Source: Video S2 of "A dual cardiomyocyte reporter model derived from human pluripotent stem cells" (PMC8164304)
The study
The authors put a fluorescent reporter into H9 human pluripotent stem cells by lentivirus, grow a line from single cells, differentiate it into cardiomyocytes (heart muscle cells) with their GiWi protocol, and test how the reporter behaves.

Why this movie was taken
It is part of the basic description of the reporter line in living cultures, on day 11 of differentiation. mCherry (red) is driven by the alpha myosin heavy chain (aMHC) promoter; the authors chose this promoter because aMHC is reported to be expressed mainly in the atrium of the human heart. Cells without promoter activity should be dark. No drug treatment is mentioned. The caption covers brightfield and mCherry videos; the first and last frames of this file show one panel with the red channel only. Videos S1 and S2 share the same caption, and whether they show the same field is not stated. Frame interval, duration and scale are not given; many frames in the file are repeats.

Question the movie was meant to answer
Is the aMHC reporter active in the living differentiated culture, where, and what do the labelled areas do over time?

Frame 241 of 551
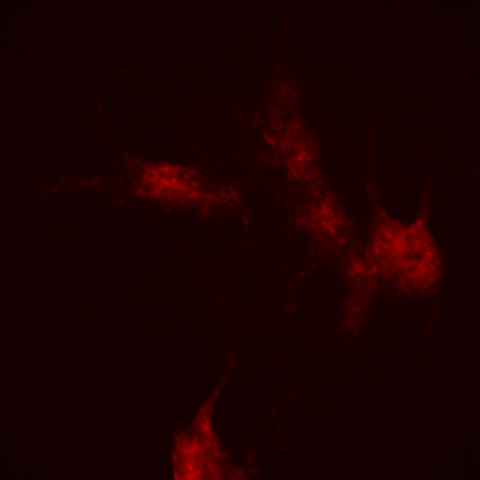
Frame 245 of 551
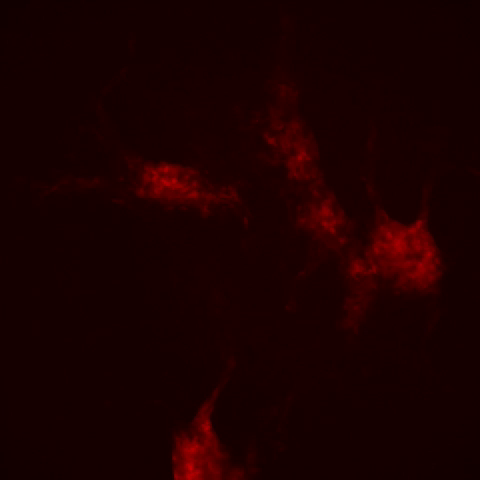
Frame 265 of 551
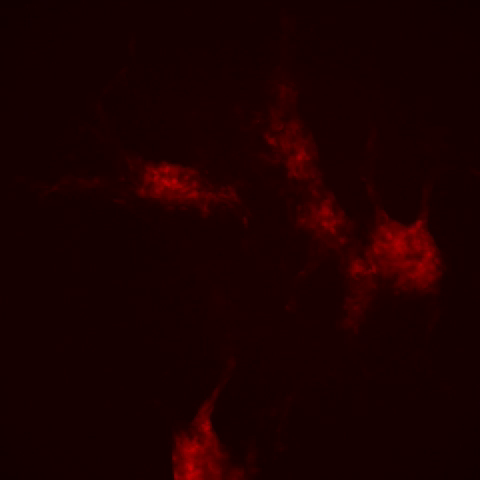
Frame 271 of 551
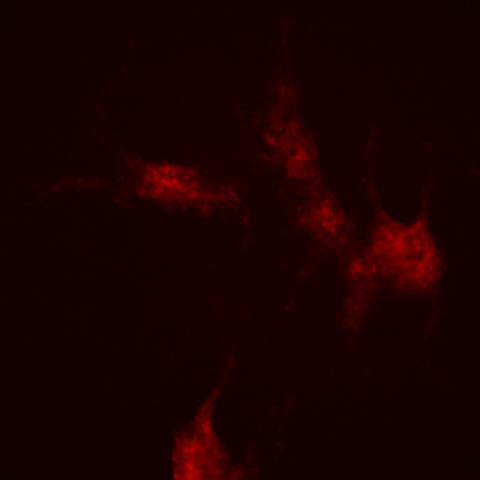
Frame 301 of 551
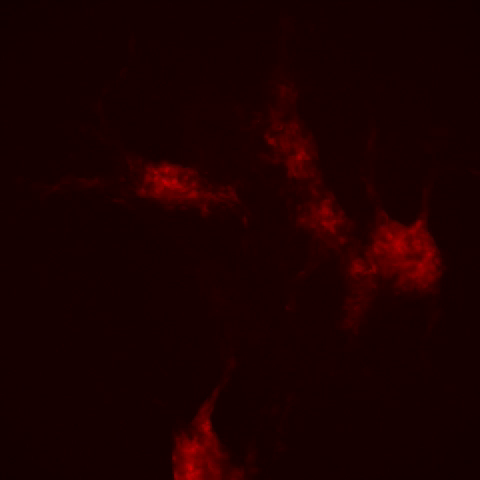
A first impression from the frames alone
Contraction appears on the far side of an unlabelled gap, and the receiving island pulls away from its neighbour. By the notes' measurements, the far band shortens at about frame 254 and the elongated island about one recorded image later. Its hooked process is drawn back toward its own island, so the gap widens. A passive tug from the band would move that end the other way, so the island is shortening actively. Brightfield notes describe continuous unlabelled tissue in the gap. Known: coupled non-muscle cells can carry excitation passively and slow it. Inference: reporter-negative cells bridge the beat electrically, or cardiomyocytes with a silent reporter are present there. Stretch-triggered activation by the band is a third possibility.

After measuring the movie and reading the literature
Beat crosses a partly contracting unlabelled gap
In one dish of human heart cells, one glowing patch contracts and a separate glowing patch contracts just after it, although the dark living tissue between them contracts only in places and mostly stretches; how the signal crosses was not measured.

What cannot be tested comes first. The movies carry no voltage or calcium signal for this gap, no identification of its cells, no cut or gap-junction block, and no stated time base. Each shows one full beat of the two patches. Mechanism is therefore inference.

What is seen, in 2 of 2 beats from one field: a wave of movement starts at the far-right clump, reaches the band, and the elongated island contracts last. In S2 the steps fall at frames 232, 242-254 and 264-266; the island's ends move inward (+0.97, -0.69 px, noise near 0.02) and its hook retreats about 1 px, widening the gap. S1 is brightfield of the same field, the field of Fig 2b, and repeats the order: frames 351, 361-369, 375-377. There the island's near end is first pulled toward the band, then moves away as the island contracts, starting from its band-facing part. Towing is rejected: the twitch is the island's own.

The gap needs a narrower account than I first gave. A central box stretches throughout (+0.4, +1.3, +2.7% area). But of 164 unlabelled boxes, 8 contract at frame 377 and 18 at frame 403; none do at 353-369, before the island fires. They form a patch beside the band, and the island's unlabelled edge contracts too. Only a strip of about 32 px between them is stretched or neutral. A synthetic test showed that a broad contraction of 4% would have been found but a thin 5-px strand at the same strength would not. So contracting unlabelled cells are present in the gap, and a complete contracting bridge is neither shown nor excluded.

This moves weight toward cardiomyocytes without visible reporter, which the paper itself reports (43.0% troponin-positive, mCherry-negative). Weak cardiomyocytes stretched by strong ones are also known (PMC9299844). Contraction broadly follows mCherry (91% of the brightest tissue, 2-5% of the darkest contracts), with exceptions at intermediate levels (25%). The early tug leaves stretch activation open. Slowing at the gap and a fixed lag are not established, and contraction order may differ from electrical order (PMC7511828).

The paper reports beating, not this timing. The nearest opened work, PMC3123623, already measured beats crossing fibroblast links. What remains is a confirmed order of contraction in one field and a mixed gap: a modest new case of a known kind. Many-beat calcium imaging followed by troponin and vimentin staining of the same gap would settle who carries the beat.

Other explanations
1. Reporter-negative or dim cardiomyocytes carry it all the way. For: unlabelled flanks do contract (18 of 164 boxes at f403); 43.0% of cells are cTNT+ mCherry- on day 12 (Fig 2d); weak cardiomyocytes can be stretched by strong ones (PMC9299844). In the synthetic test a 5-px strand imposed at 4% area contraction left the averaged box positive at f369 (+0.08%) and f377 (+0.55%), so a thin strand is invisible to that measure. Against: no gap box contracts before E; a 14-px-wide contraction of 4% would have been detected (-1.8 and -1.2%). Probability 0.45.

2. Stretch-triggered activation of E. For: E's near end is tugged 0.10 px toward the band and mid E is stretched 0.2% one image before firing. Against: very small. Not excluded, 0.12.

3. Passive towing of E. Rejected: both ends move inward, the near end away from the band (2 of 2 beats).

4. Two independent pacemakers by coincidence. Only 2 beats; same order in both. 0.10.

5. Video compression. Rejected as cause: f264-266 is not a keyframe and brightfield repeats the order.

6. A path outside the view or focal plane. Not excluded, 0.1 (overlaps 1).

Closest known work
Nearest opened: PMC3123623 (passages). Cardiomyocytes linked by one or two fibroblasts fire in sequence, delays 0.67-2.2 ms and 11 ms. Same: a beat crossing a link of other cells. Differs: built on a chip, electrically recorded, link cells identified.

PMC9299844 (passages opened): hiPSC-cardiomyocyte sheets on rigid surfaces, strong cells shorten and weak ones are stretched. Same mechanics as the stretched gap.

PMC7511828 (passages opened): contraction order need not follow excitation order.

PMC4886689 (passages opened): passive current across scar, partly by Cx43. It cites Gaudesius 2003 (coupling over extended distances by fibroblasts), which I did not open.

PMC5081362, PMC10920281, PMC7113375: abstract openings only; non-muscle coupling alters or slows conduction.

Left as new: only the particular case, a strain map of a naturally formed gap between two aMHC-mCherry patches in one field, 2 beats.

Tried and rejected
'The gap only stretches': I first concluded this from one box; sliding 164 boxes showed 18 contracting at f403, so it is withdrawn. 'No contracting path': holds for area strain, but the synthetic test shows a 5-px strand at 4% would be missed, and a path in minimum principal strain exists (-1.7% at f377, -4.5% at f403); 17 of 164 boxes pass -1% in that measure at f369, before E. Sideways narrowing of stretched tissue can give the same, so it decides neither way.

Also against: unlabelled tissue of 29-35 grey levels contracts by over 2% in 25% of its area, so reporter brightness does not mark all contraction. Slowing at the gap: not demonstrable. Fixed lag: one beat per movie. Towing and compression artefact: rejected. Voltage, calcium, staining, block, cut: cannot be run here.

